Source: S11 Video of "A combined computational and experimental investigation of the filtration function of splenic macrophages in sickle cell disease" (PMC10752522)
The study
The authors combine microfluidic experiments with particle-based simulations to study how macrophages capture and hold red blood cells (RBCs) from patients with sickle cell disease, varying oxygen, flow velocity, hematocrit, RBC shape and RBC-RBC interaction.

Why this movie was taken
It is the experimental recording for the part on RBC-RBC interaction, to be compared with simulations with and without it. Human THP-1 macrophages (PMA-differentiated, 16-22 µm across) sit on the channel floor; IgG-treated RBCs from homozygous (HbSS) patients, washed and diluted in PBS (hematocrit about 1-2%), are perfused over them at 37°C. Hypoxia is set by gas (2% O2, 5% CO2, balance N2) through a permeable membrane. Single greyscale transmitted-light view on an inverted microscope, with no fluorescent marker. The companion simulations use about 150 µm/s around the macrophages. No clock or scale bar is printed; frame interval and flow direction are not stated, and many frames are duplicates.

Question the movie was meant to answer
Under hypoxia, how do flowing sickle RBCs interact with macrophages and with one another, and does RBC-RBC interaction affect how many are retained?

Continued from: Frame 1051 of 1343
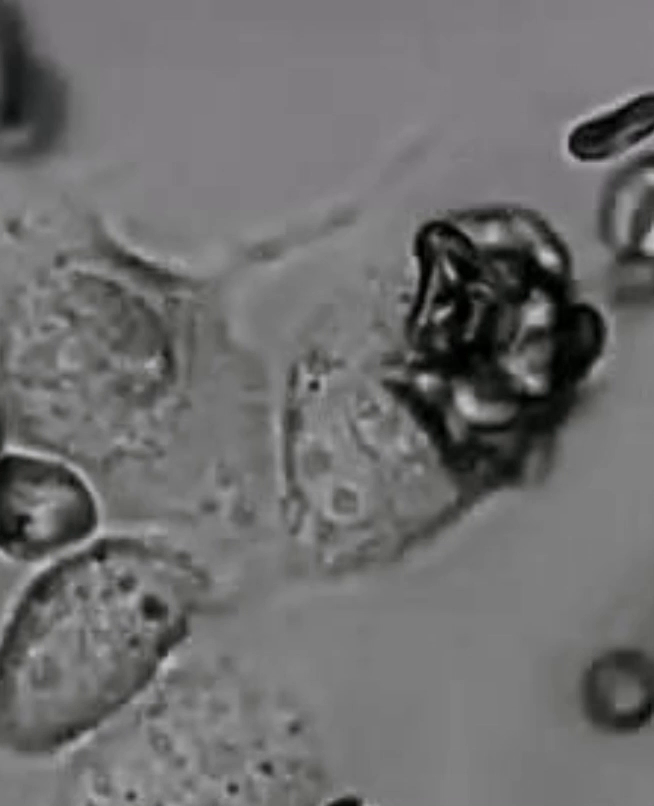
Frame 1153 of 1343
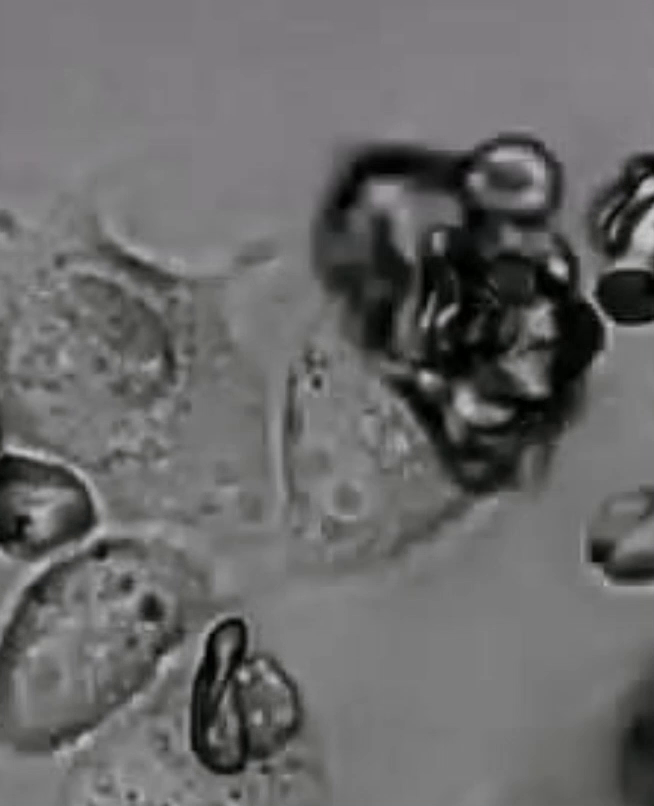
The captured cluster is still on its plateau, but visitors to it are slowed more than they are stopped. A small, dark, rounded RBC, arriving alongside other cells, reached the lower edge, then in successive views lay on the outer side, against the knob, and now in the gap beyond it. This is most simply one RBC rolling around the rim, passed from one held cell to the next by contacts strong enough to delay it but not yet to hold it. The cells that came with it were swept on.

Bare macrophage also slowed a visitor without keeping it. A speckled RBC moved across the central macrophage over three views, touched the cluster's edge and was gone; another at its junction left sooner. Their bumpy outlines suggest crenation or HbS polymer distorting the membrane, so an altered shape alone did not secure retention. Beyond the cluster, a folded RBC has stayed put over the interval, probably bound to something out of view.

A large clump crossed the lower macrophages. An elongated RBC and a speckled one, first seen beside it, have stayed touching over the lower macrophage after it moved on, so a third trap may be forming. The same clump, or one like it, now overlies the cluster's macrophage-facing upper side, with a round RBC at its top; it could lodge, pass, or pull members loose. Engulfment is still not evident.

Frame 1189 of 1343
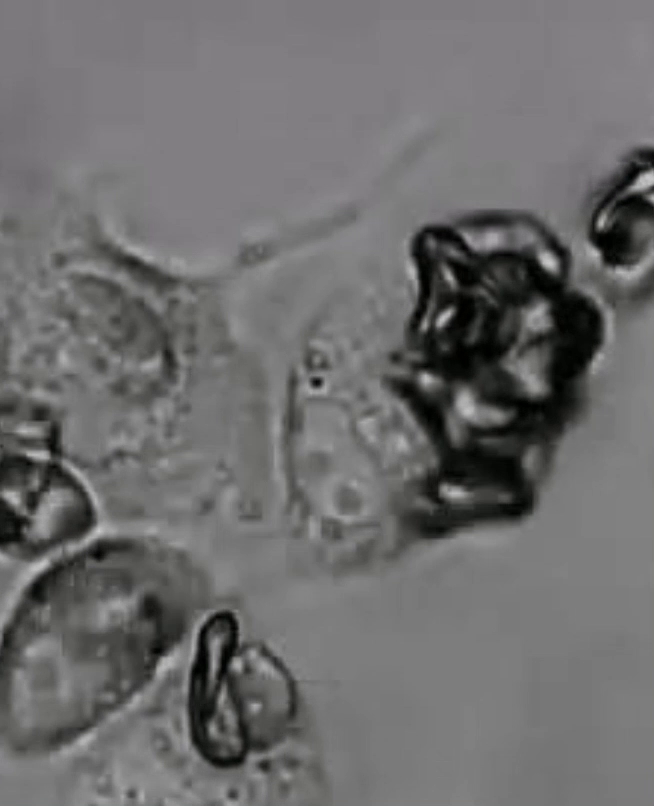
RBC–RBC contact has now held a cell for a while with no macrophage body visible beneath it. The small dark RBC that had moved around the central cluster's rim crossed the gap to the folded RBC beyond it and has stayed pressed against it, giving the two together a curled outline. Adhesion to the folded cell, or shelter in its bend, probably holds it; a bond to the channel floor is possible.

The third trap is established: the elongated and speckled RBCs on the lower macrophage stayed together throughout, almost motionless. Both overlie the macrophage, so each may have its own IgG–Fcγ receptor bonds, with mutual adhesion or shelter helping. The pair did not recruit: a round RBC touched its upper end and was gone by the next view, and the pair shifted only slightly. The RBC at the lower-left junction also still holds, and a new cell now overlaps it.

The large clump and round RBC left the central cluster promptly without dislodging its core, its outer knob or the curved RBC across its top, which looks as it did before the clump covered it.

A dark, angular RBC has only just reached the cluster's lower edge, its retention untested. Engulfment is still not evident.

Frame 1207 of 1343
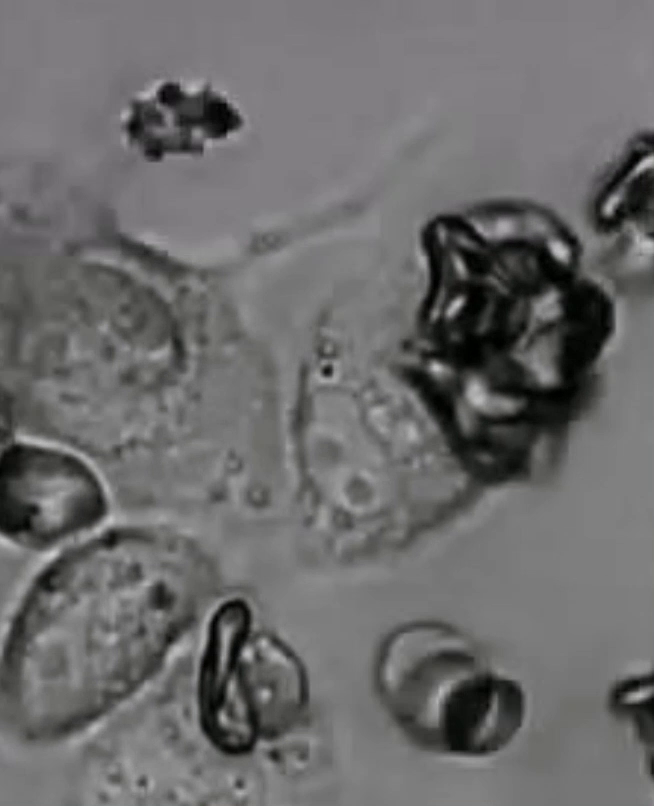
The traps are holding what they have but still not recruiting, and a cell held by another RBC is now coming loose. The dark, angular RBC at the central cluster's lower edge did not lodge. In successive views a similar cell stood upright on the outer side, then lay beside the folded RBC, then was gone, so it most likely rolled around the rim and was released. Its contact spanned several views without capture, so any RBC–RBC attraction at that exposed edge was too weak to stop it.

As it passed, the small dark RBC pressed against the folded one moved along it and now sits at a different place on its edge. The collision may have broken part of its hold, so RBC traffic can undo RBC–RBC capture as well as feed it. The cluster's core, its outer knob and the curved RBC across its top stayed in place.

The pair on the lower macrophage and the RBC at the lower-left junction also held, the latter after its overlapping cell left. A bumpy RBC appeared successively over the neighbouring macrophage, at its margin and in the open channel; if it is one cell, it was carried across without binding.

Overlapping round RBCs now pass beyond the pair, apparently travelling together, but overlap in projection is possible. Engulfment is still not evident.

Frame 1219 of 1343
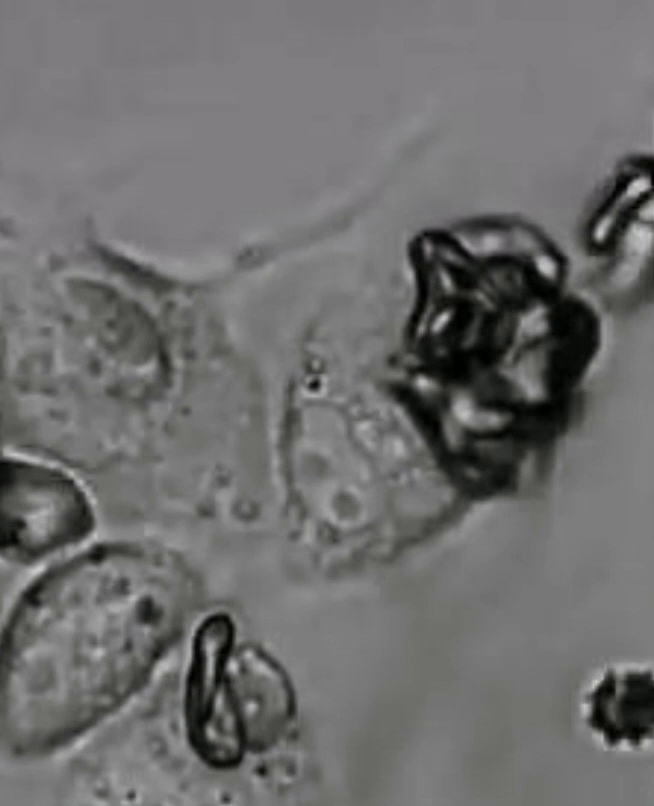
The three traps held every visible member and recruited none, but the folded RBC beyond the cluster has lost its passenger. The small dark RBC that had been pressed against it is gone, and the folded cell itself stayed and shows two bright parts again. Contact with another RBC therefore delayed this cell through many views without holding it for good, as expected if RBC–RBC adhesion or shelter is weaker than direct anchorage.

The central cluster, its outer knob and the curved RBC across its top, the pair on the lower macrophage and the RBC at the lower-left junction kept their places relative to the macrophages; all shifted together with the field, so this is not rolling or bond slippage.

The overlapping round RBCs and the bumpy RBC were gone by the next view, without having lodged. A blurred shadow then crossed the neighbouring macrophage and vanished, probably an RBC travelling too high to form receptor bonds. A spiky RBC now lies in the open channel, touching neither a macrophage nor a held cell, so it does not test adhesion. Its spikes suggest crenation, though HbS polymer could contribute. Engulfment is still not evident.

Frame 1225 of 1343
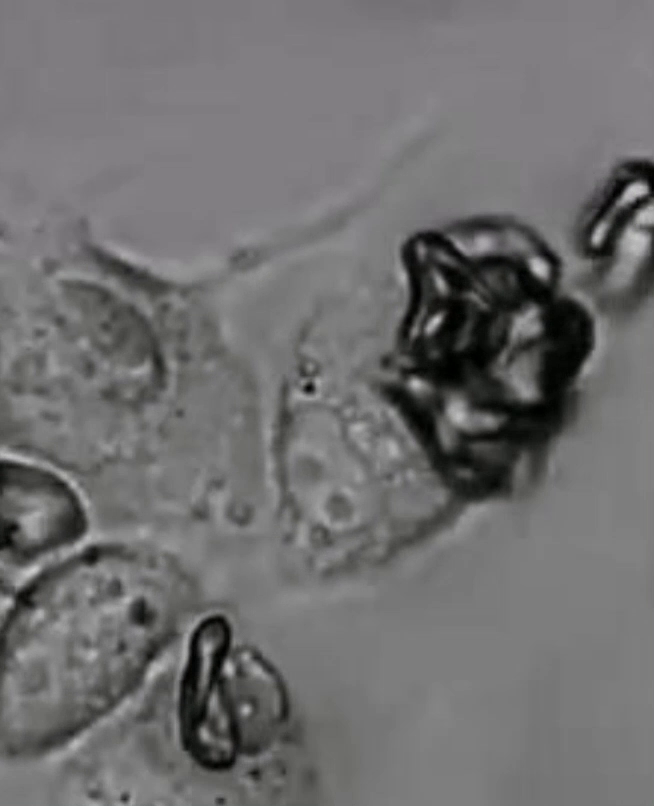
The three traps simply kept what they had, and no new RBC was tested against them. The spiky RBC was carried out of the open channel without touching a macrophage or a held cell, so its loss says nothing about how well crenated or sickled cells bind.

The central cluster, with its outer knob and the curved RBC across its top, kept its arrangement, as did the pair on the lower macrophage and the RBC at the lower-left junction. They moved only with the macrophages in a slight shift of the whole field, so there is no sign of rolling or bond slippage. The folded RBC beyond the cluster also stayed.

With no collision in this brief interval, the result shows only that existing anchorage, probably IgG–Fcγ receptor bonds plus bracing by neighbours in the cluster, withstands steady drag. The pair's outlines remain distinct above the macrophage, and engulfment is still not evident.

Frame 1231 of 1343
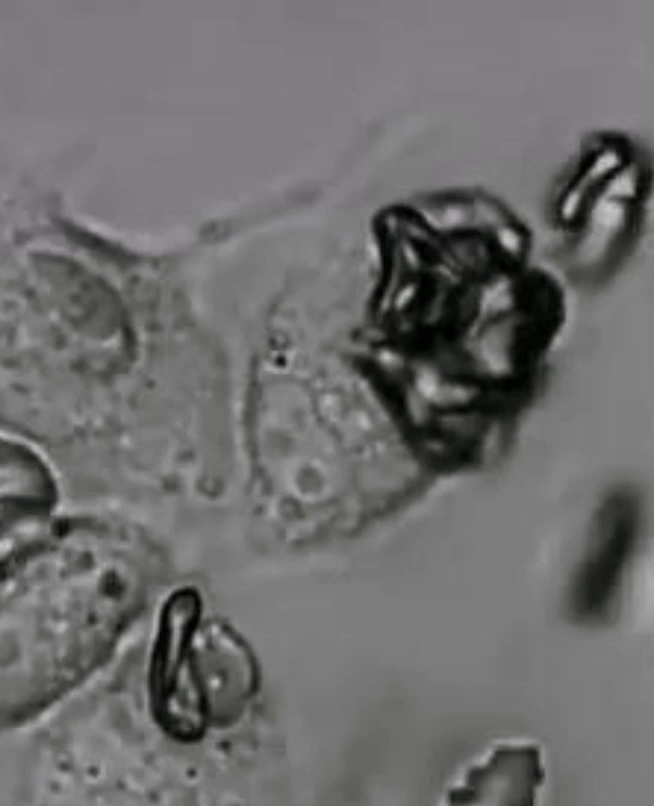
The three traps again held all their visible members without recruiting. The central cluster, its outer knob and the curved RBC across its top kept their arrangement, as did the pair on the lower macrophage. They moved only with the macrophages as the whole field shifted, so existing anchorage still withstands the drag. The RBC at the lower-left junction also held, although part of it is now out of view.

The same shift shows the folded RBC beyond the cluster more completely. It kept its distance from the cluster and has no macrophage body visible beneath it, which weakens my earlier guess that its anchor lay out of view. It is probably stuck to the channel floor or to a thin process too faint to see, and its two parts could be one folded cell or a pair.

A blurred, elongated RBC, at another height, and a jagged, angular one have just appeared in the open channel. Their shapes fit HbS polymerisation, but neither touches a macrophage or held cell, so their adhesion is untested. Engulfment is still not evident.

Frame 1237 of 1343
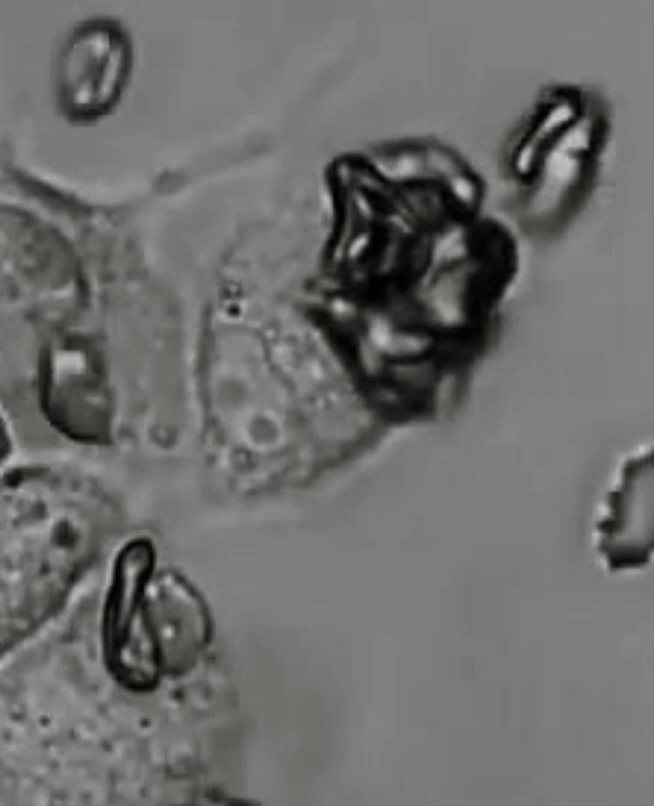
The three traps kept their captured RBCs, and a fresh contact on bare macrophage is only beginning. A dark, cup-like RBC now overlies the neighbouring macrophage, between its nucleus and its border with the central one, where no RBC lay before. Its sharp outline puts it near the height of the macrophage surface, so IgG–Fcγ receptor bonds could form there without help from other RBCs. Its retention is untested, and its sudden appearance argues against an engulfed cell.

The central cluster, its knob, the curved RBC and the pair on the lower macrophage moved only with the macrophages as the field shifted again, so steady drag still causes no visible slippage. The folded RBC also held its distance from the cluster. The junction RBC is now almost out of view and can no longer be judged.

The elongated and jagged RBCs were carried from their places. An oval RBC beyond the thin process and a crenated one in the open channel touch no trap, so neither tests RBC-RBC adhesion.

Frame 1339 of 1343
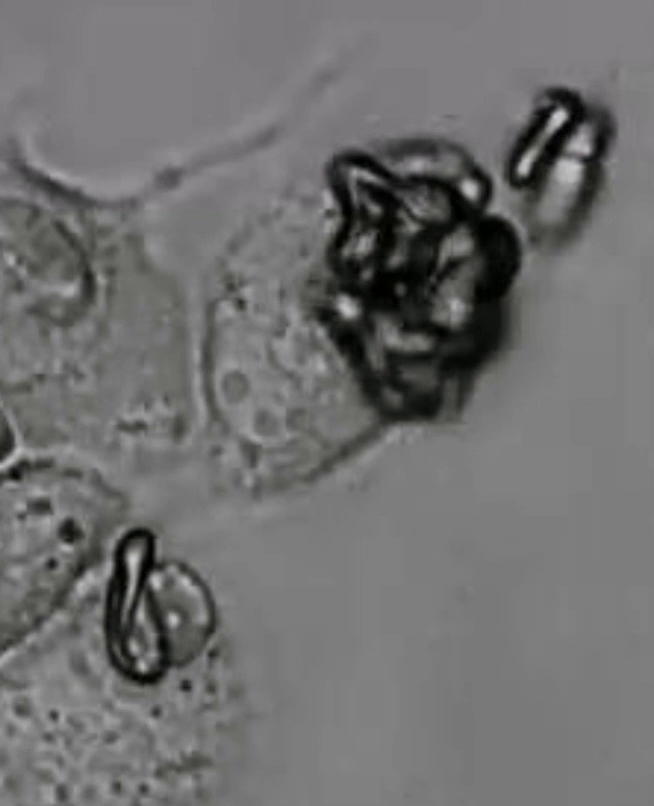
The three traps ended with every captured RBC they could be seen to hold, while a last burst of visitors was slowed but not captured. The cup-like RBC did not bind firmly: a cell on its path crept over the neighbouring macrophage and off its far edge through several views, a slow passage that suggests transient contact with the surface. A clump crossed the lower-left macrophage, the central one's border and the cluster's upper tip in successive views and was swept on. A squarish or oval RBC slid past the pair, and a round RBC with a rod-like partner reached the cluster's lower edge, after which a round RBC passed the outer knob and the folded RBC; none stayed. RBCs travelling together in the open channel also left, so mutual contact without anchorage did not retain them.

Few RBCs pass in the latest views, but cells were still drifting the same way shortly before and one blurred shadow crossed beside the cluster, so the suspension has probably thinned rather than flow having clearly stopped. The cluster's slightly changed inner detail fits a small focus change.

Overall, this movie suggests RBC–RBC contact can add to retention when the neighbours are anchored, but seldom does so for long. Adhesion, obstruction and shelter cannot be separated here, and engulfment was never evident.

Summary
THP-1 macrophages on the channel floor act as a selective filter: sickle RBCs are kept only when their bonds, probably IgG–Fcγ receptor bonds helped by neighbours, withstand the drag of flow. With no clock, times are frame numbers, and the picture changes only every six frames. One RBC sat at the central macrophage's downstream margin at frame 1. A file of three cells crept over the neighbouring macrophage; two left by 157 and the third, probably an RBC, held at the lower-left junction from then until it passed almost out of view near 1237. A crescent-shaped RBC joined the first by 169, and two more made a cluster of four by 337. A disc-like cell lodged by 463, a pale folded one by 517, a jagged one by 523 and probably a wedged one by 697, while many visitors left. A clump on the neighbouring macrophage turned, shifted and detached by 805. A two-lobed addition covered the cluster's rim from about 769 and was torn away by 853, exposing a knob that is probably the first RBC, still in place. The pale cell, by then stretched across the top, and the rest of the cluster stayed almost unchanged to 1339. A pair on the lower macrophage held from 1141 to the end.

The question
The movie answers partly. Flowing RBCs usually touch macrophages and one another and then leave, but some lodge against captured neighbours (331–571), so an anchored RBC can help retain others. An earlier spleen-on-chip study with THP-1 cells also saw sickle RBCs gather where others had already adhered (PMC9963977). More often contact only delays a cell: RBCs slid or rolled around the cluster for several views and left (1033–1051, 1189–1207), and one small RBC was held against the folded RBC from 1159 to about 1201 before being lost by 1213. When a touching pair reached the cluster, only one cell stayed (445–463). RBC–RBC attachment may even promote loss, since a whole clump detached by 805 and the exposed two-lobed mass by 853. Adhesion, obstruction, shelter and hidden macrophage contact cannot be separated. Without a matched recording lacking RBC–RBC interaction, or of the same cells at normal oxygen, this movie cannot show how much interaction changes the number retained, or that hypoxia causes it.

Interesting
1. The macrophages held IgG-coated RBCs without visible engulfment through 1339. Stiffness and low oxygen are unlikely to be the simple reason: in other work THP-1 cells took in sickled RBCs faster under hypoxia, in about 5 minutes against 20 or more for unsickled ones (PMC9963977). A short recording, flow, or RBCs held by neighbours rather than by macrophage could explain it. I am fairly sure none was visible, but unsure why. Timed, longer recordings with labelled actin and a pH-sensitive RBC dye would test this.

2. The central macrophage's downstream margin gathered most captures, while its bare surface and other macrophages repeatedly failed to hold RBCs (1051–1153). Slower flow in its lee, a receptor-rich patch or the first RBC acting as a seed could each explain this. The pattern is clear, but it comes from one cell. Reversing the flow, Fcγ receptor imaging and repeated seeding would separate these.

3. The clump on the neighbouring macrophage turned and moved off the nucleus before detaching (697–805). Flexible tethers, perhaps membrane strands, could allow this, but exchange of cells is possible, so I am moderately sure. Faster imaging with membrane dye, stepped flow and Fc-receptor blockade would test it.

